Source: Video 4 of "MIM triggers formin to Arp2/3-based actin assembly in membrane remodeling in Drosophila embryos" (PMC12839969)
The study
The authors deplete, overexpress or truncate DMIM in early Drosophila embryos, when nuclei divide in a shared cytoplasm beneath the surface, and examine actin, endocytosis and the shape of the plasma membrane, which forms apical caps over nuclei and furrows between them.

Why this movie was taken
It is part of the basic description of where DMIM is found. The living embryo is a dmim loss-of-function mutant expressing full-length DMIM fused to mCherry, driven by maternal Gal4. Gray shows DMIM-mCherry, the only label; nuclei and membrane are not marked separately. Confocal imaging in nuclear cycle 12, covering interphase to metaphase. The large panel is a grazing (surface) section; the strips above and to the right appear to be orthogonal (sagittal) views of the same stack, and the black corner is empty. The printed clock (min:sec) runs from 00:00 to 10:29 over 18 frames, about 37 s apart if evenly spaced. Scale bar 5 µm.

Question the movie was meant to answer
Where is DMIM in the embryo during a syncytial division cycle, and does its distribution change as the cycle proceeds?

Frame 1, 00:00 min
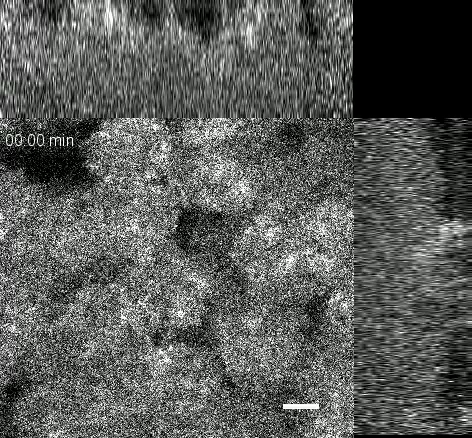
The syncytial fly embryo is one large cell whose nuclei divide just beneath a shared plasma membrane. In each cycle, centrosomes organise that cortex: in interphase, Arp2/3-built actin and folded, villous membrane form a cap over each nucleus. As mitosis approaches, the caps spread and flatten, and furrows between neighbours deepen to keep spindles apart. DMIM's I-BAR domain should bind phosphoinositide-rich, outward-curving membrane and link it to actin, so DMIM could act in the caps, in the furrows or in both. Here DMIM-mCherry is expressed in a dmim mutant, so no normal endogenous DMIM should compete with it, and its distribution can be followed from interphase toward metaphase.

At the start, DMIM is mostly diffuse, with modest enrichment in ill-defined surface patches several micrometres wide. These are probably young caps of early interphase, though without a nuclear marker I cannot assign them to nuclei. Dark gaps between some patches coincide with notches at the apical edge in the side views, so the surface probably dips there and the section passes outside the embryo. Haze extends well below the cortex, consistent with a large cytoplasmic pool, although background contributes in this noisy image. No continuous furrow network is labelled yet.

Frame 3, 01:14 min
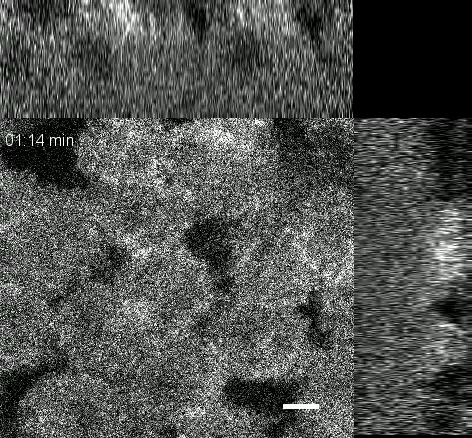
The cortex is probably organising into separate caps, each bulging outward over a nucleus, with DMIM concentrating near their apical surfaces. In one side view, a single weak enrichment has become two DMIM-rich bulges with a distinct notch between them, while the deeper cytoplasm remains diffuse. In other work, centrosome-directed actin assembly and folded membrane build such caps in early interphase, and DMIM's I-BAR domain could bind that membrane. Still, these fixed planes may be catching different parts of a shifting surface, so this need not mean DMIM was newly recruited.

The spaces between bulges are also being remodelled: one gap opened within the first 37 s and persists, while the central one lengthened and then shortened. This fits growing caps closing the spaces between them, though surface height could contribute. Faint DMIM-poor zones beneath some bulges may be nuclei excluding the protein, but noise makes that tentative. DMIM still marks no continuous furrow network.

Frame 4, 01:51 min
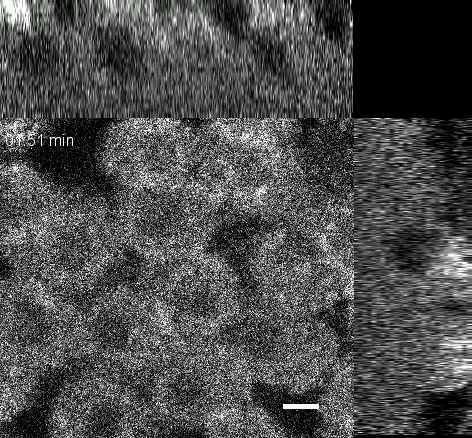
The embryo's cortex is probably resolving into nucleus-and-cap units, with DMIM enriched at the apical surface and depleted just below. One side view now shows a rounded DMIM-poor zone directly under a DMIM-rich bulge, and the other shows similar zones several micrometres wide. This strengthens the idea that nuclei exclude the protein, though they remain unmarked. DMIM is therefore probably drawn to the folded, actin-rich cap rather than simply filling cytoplasm around the nucleus.

The whole surface also moved sideways by roughly 3-4 µm in 37 s, since the gaps shifted together in the same direction. Cortical flow or movement of the embryo could do this. The stronger apical patches may therefore be different caps entering the fixed side planes, rather than new recruitment.

The central gap now branches, as expected where three rounded caps meet. Because the gaps persist, my earlier suggestion that growing caps were closing them is not yet supported. DMIM still marks no continuous furrow network.

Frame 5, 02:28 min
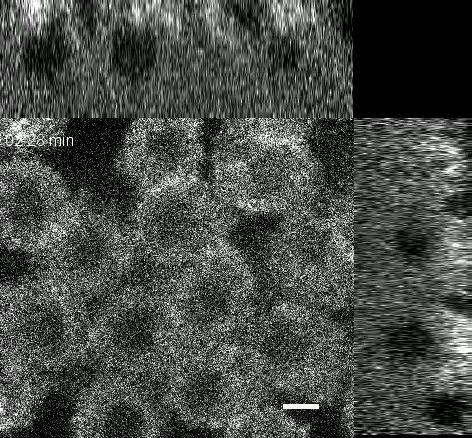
The cortex now reads as repeated nucleus-and-cap units. Both side views show round, DMIM-poor zones about 5-6 µm across, each below a DMIM-rich apical bulge, and many units in the surface section have a dim centre ringed by DMIM. That size, shape and repeat make interphase nuclei excluding the protein the best explanation, although nuclei are still unmarked. Nuclei may be swelling as they import protein, but drift of the cortex, slower than before at just over 2 µm in the same direction, could also have centred them in the fixed side planes.

The caps are also more distinct. A narrow cleft now separates two neighbours that were nearly confluent, and the side views show notches between bulges, further weakening my idea that growing caps were closing these gaps. DMIM brightens along a few cap edges, which could be rim enrichment or the section cutting obliquely through each domed cap. It still does not mark a continuous furrow network.

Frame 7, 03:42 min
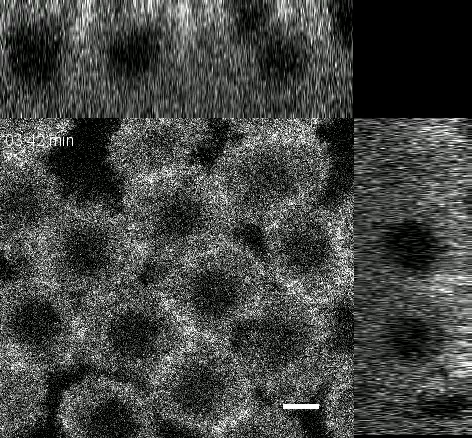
The nuclei are probably still growing in interphase while their caps spread toward one another. In both side views, the DMIM-poor zones are darker, sharper and wider, now about 7 µm across. They keep nearly the same depth, and the sideways drift has slowed to about 1 µm or so, so simple movement through the planes is a weaker explanation than before. Nuclear import and chromatin decondensation usually drive this swelling, although nuclei remain unmarked.

DMIM is also gathering between nuclei. Short bands now follow several borders between neighbours, and in the side views the brighter patches extend down between nuclei instead of lying mainly above them. Midway between nuclei the signal is now about a tenth brighter than in the cytoplasm next to each nucleus, whereas at 02:28 the two were equal. Cytoplasm confined between larger nuclei would not by itself become more concentrated, so DMIM is probably binding cap margins or early furrows. A companion movie supports this: at the same stage DMIM follows the membrane marker tGPH along these borders. Here the bands are still broad and discontinuous.

The central gap has shrunk steadily, reviving the idea I had discounted, that expanding caps close the spaces between them. Larger gaps persist elsewhere.

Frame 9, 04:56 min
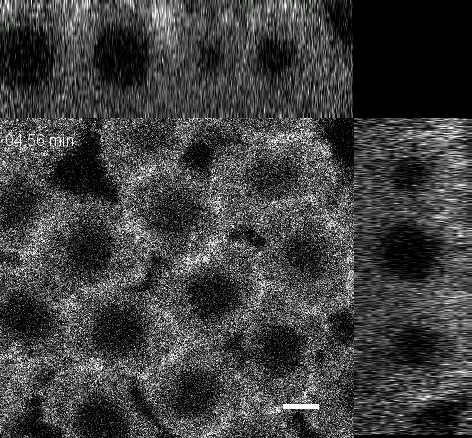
Growing caps are probably closing the remaining spaces in the cortex and packing it into polygons. Broad gaps have narrowed to triangular pockets where several caps meet, or to thin clefts between neighbours; the arc around one rounded cap has largely closed. The nuclei keep nearly the same depth in the side views, so a simple focus shift is less likely, though a local rise or flattening of the surface would look similar.

The nuclei probably continue to swell: the best-centred DMIM-poor zone is now nearly 8 µm wide. They are also moving relative to one another, some by 2-3 µm while others barely shift, suggesting local rearrangement rather than whole-embryo drift. The smaller zones now appearing in both side views may be nuclei expanding or shifting into those planes.

DMIM forms longer bands around nuclei, some flanking the clefts. The borders stay about 15% brighter than the cytoplasm beside each nucleus, which favours DMIM bound to membrane or actin at cap margins and shallow furrows over cytoplasm merely displaced by the nuclei. The large diffuse pool remains, so the bands are still broad, with no sharp, continuous furrow network.

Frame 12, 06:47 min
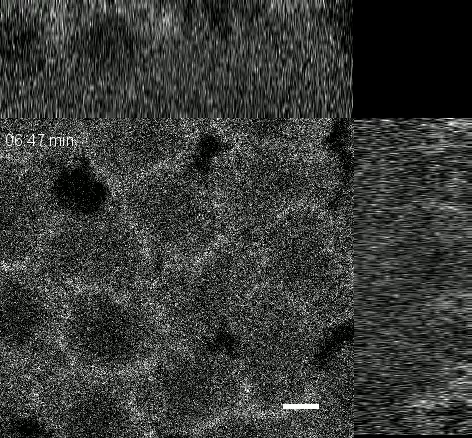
The nuclei have probably entered mitosis: their envelopes become permeable and DMIM spreads into the space it had been excluded from. Nuclear signal was about a fifth of the surrounding cytoplasm's at 06:10 and averages nearly three-quarters of it 37 s later. Both side views lose most zones through their depth, so a focus shift alone is unlikely. In other work, fly syncytial nuclei largely keep their envelope, but disassembling pores let cytoplasmic protein in. This strongly supports the zones being nuclei. All are part-filled, but those on one side of the field are only a little over half-filled, probably because they are slightly behind in the mitotic wave.

The caps were already losing DMIM: from 04:56 to 06:10 the brightest apical regions fell from about 2 to 1.7 times the deep cytoplasm. Caps may be flattening and losing folds, DMIM may be leaving them, or surface position may have changed. As the nuclei fill, the surrounding cytoplasm dims by nearly a fifth in one step, more than the slow bleaching before it, so dilution into the nuclei probably contributes. Narrow clefts closed before the nuclei filled, as expected of spreading caps, but several larger pockets remain.

Faint DMIM bands still trace parts of polygonal borders, about a tenth brighter than nearby cytoplasm. With exclusion ending, their survival supports cap margins or early furrows. They remain weak and discontinuous.

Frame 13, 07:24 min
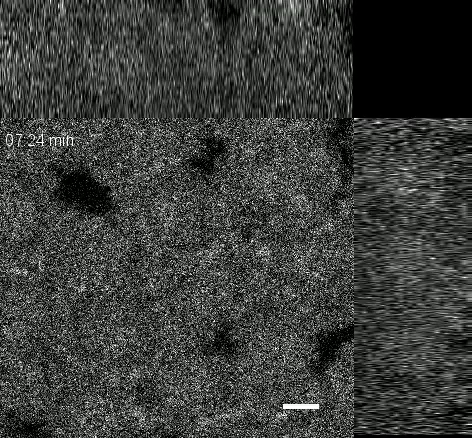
The nuclei have now finished filling. All the measurable zones, only part-filled at 06:47, have reached or slightly passed the level of their surroundings within 37 s, and neither side view shows a clear nucleus any more. This supports a short mitotic wave, with neighbours entering prometaphase less than a minute apart, although nuclei remain unmarked. The former nuclear areas are now about a fifth brighter than their surroundings, so DMIM may collect weakly in the early spindle region, though the surface dipping between domes could exaggerate this.

DMIM is otherwise almost uniform across the cortex and through the depth of the side views. The polygonal bands that outlasted nuclear exclusion have largely faded, leaving only small, weak patches. Free protein would be expected to mix over such short distances within seconds, so bands that survived and then vanished fit DMIM that was held at cap margins or furrows and released as mitosis began. Bleaching is a poor explanation, because overall signal rose slightly. In a companion movie, the membrane marker tGPH stays on the furrows after DMIM leaves them, so DMIM can be lost while the membrane remains.

The larger dark pockets barely change, so the surface still dips between some caps. Furrows may be deepening there or elsewhere, but DMIM does not outline them.

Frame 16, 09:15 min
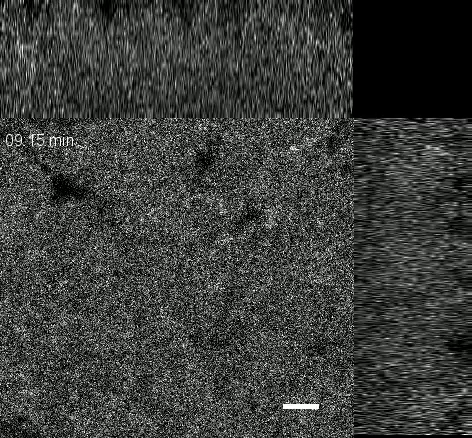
The mitotic cortex is closing its remaining gaps, probably as neighbouring caps meet and their membranes draw together into narrow furrows. The pockets that had barely changed by 07:24 shrink over successive time points: the largest narrows to a slit and then a smaller pocket with a thin tail, while two others nearly disappear. A small pocket that opened by 08:01 between other caps persists, so closure is uneven, and local changes in surface height could contribute.

In the side views, several shallow notches now indent the apical edge, some about 10 µm apart, roughly one nucleus-and-cap unit. The surface therefore probably still dips between domes even as the gaps narrow. Furrows may extend deeper with their two membranes too close to resolve, but this label cannot show that.

DMIM stays almost uniform through surface and depth, with no nuclear zones returning, consistent with continued mitosis. A few weak patches appear near pockets, but they form no furrow outline, supporting a largely cytoplasmic mitotic pool.

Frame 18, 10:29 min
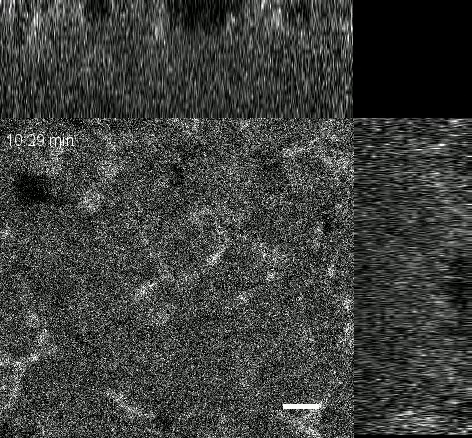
DMIM is probably returning to the cortex as mitosis ends, gathering on furrow and cap membrane that is starting to reorganise. Faint streaks at 09:52 become clearer bands by 10:29: one broken line runs for over 10 µm, and another forms a three-way junction, as expected where three units meet. In one side view, DMIM-rich columns reach a few micrometres down from the surface, and the brightest apical regions recover from about 1.5 to 1.9 times the deep cytoplasm. Nuclear exclusion cannot explain these bands, because no clear DMIM-poor nuclei have returned.

The movie is described as ending at metaphase, but this last time point may be anaphase or later. It comes more than 3 min after the nuclei filled, and the envelope-open phase of cycles 10-12 lasts about 3 min in earlier observations [PMC3813724]. The surface also shifted sideways by about 3-4 µm in the last 37 s, and fly nuclei are known to move collectively after anaphase onset [PMC3813724]. Furrows regress in anaphase while actin returns to the caps [PMC4359736]. In a companion movie of DMIM with tGPH, DMIM streaks likewise reappear as the furrow network begins to break up. Without a chromosome marker the stage remains an inference.

A broad hollow also appeared at the apical edge, so changed surface height could have brought membrane into the section. Rounded patches about 3 µm wide could be new caps or folded membrane, but remain unidentified.

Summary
In the syncytial embryo, each nucleus organises the cortex above it: actin and folded membrane form a cap, which spreads until neighbours meet and furrows separate the units. From 00:00 to 01:51, DMIM was enriched in apical bulges, probably interphase caps, above a large cytoplasmic pool. DMIM-poor zones, almost certainly nuclei, appeared below the bulges and reached nearly 8 µm by 04:56, probably through nuclear import. Meanwhile the gaps between caps narrowed, and DMIM formed broad bands between nuclei, 10-20% brighter than the cytoplasm beside them, probably at cap margins and shallow furrows. Apical enrichment began to fall between 04:56 and 06:10. The nuclei were part-filled with DMIM at 06:47 and full by 07:24, probably as envelopes became permeable at mitotic entry. The bands then faded, leaving DMIM nearly uniform, and the remaining gaps shrank unevenly until 09:15. Streaks at 09:52 became narrower, broken bands by 10:29, when the surface also shifted, probably as mitosis was ending.

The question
DMIM is cytoplasmic throughout, with an added cortical pool that changes with the cycle. It is enriched in apical caps in interphase (best seen in the side views at 01:51) and along borders between units by 04:56, leaves the cortex around mitotic entry (07:24), stays largely cytoplasmic through the probable metaphase period, and returns to surface bands at 10:29. A companion movie supports the membrane assignment: DMIM follows tGPH in interphase, then leaves furrows that tGPH still marks strongly. In this movie, without membrane or chromosome markers, furrow location and mitotic stage remain inferred, especially at 10:29. Noise, surface movement and Gal4-driven expression also limit how well this represents endogenous DMIM.

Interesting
1. DMIM lost most of its cortical pattern by 07:24, as nuclei filled, while furrow membrane persists in the companion movie. Mitotic kinases might release it from membrane or actin; confidence in release is fairly high, in the cause low. The authors describe the isolated I-BAR domain as staying cortical into metaphase, so other regions may be needed for release. Phosphosite mutants in those regions, imaged with membrane and histone markers, would test this.

2. At 06:47 some nuclei were little more than half-filled while others were nearly full. This probably reflects a mitotic wave reaching neighbours less than a minute apart, and confidence is fairly high. Histone and nuclear-pore markers at faster frame rates would show whether DMIM entry follows pore disassembly.

3. At 10:29, bands and rounded DMIM patches about 3 µm wide returned. They could mark regressing furrows and new caps after anaphase onset (moderate confidence), or membrane brought into the section by surface movement. Co-imaging histone, centrosomes, actin and endocytic markers into the next cycle would distinguish these; comparison with endogenously tagged DMIM would test whether expression level causes them.

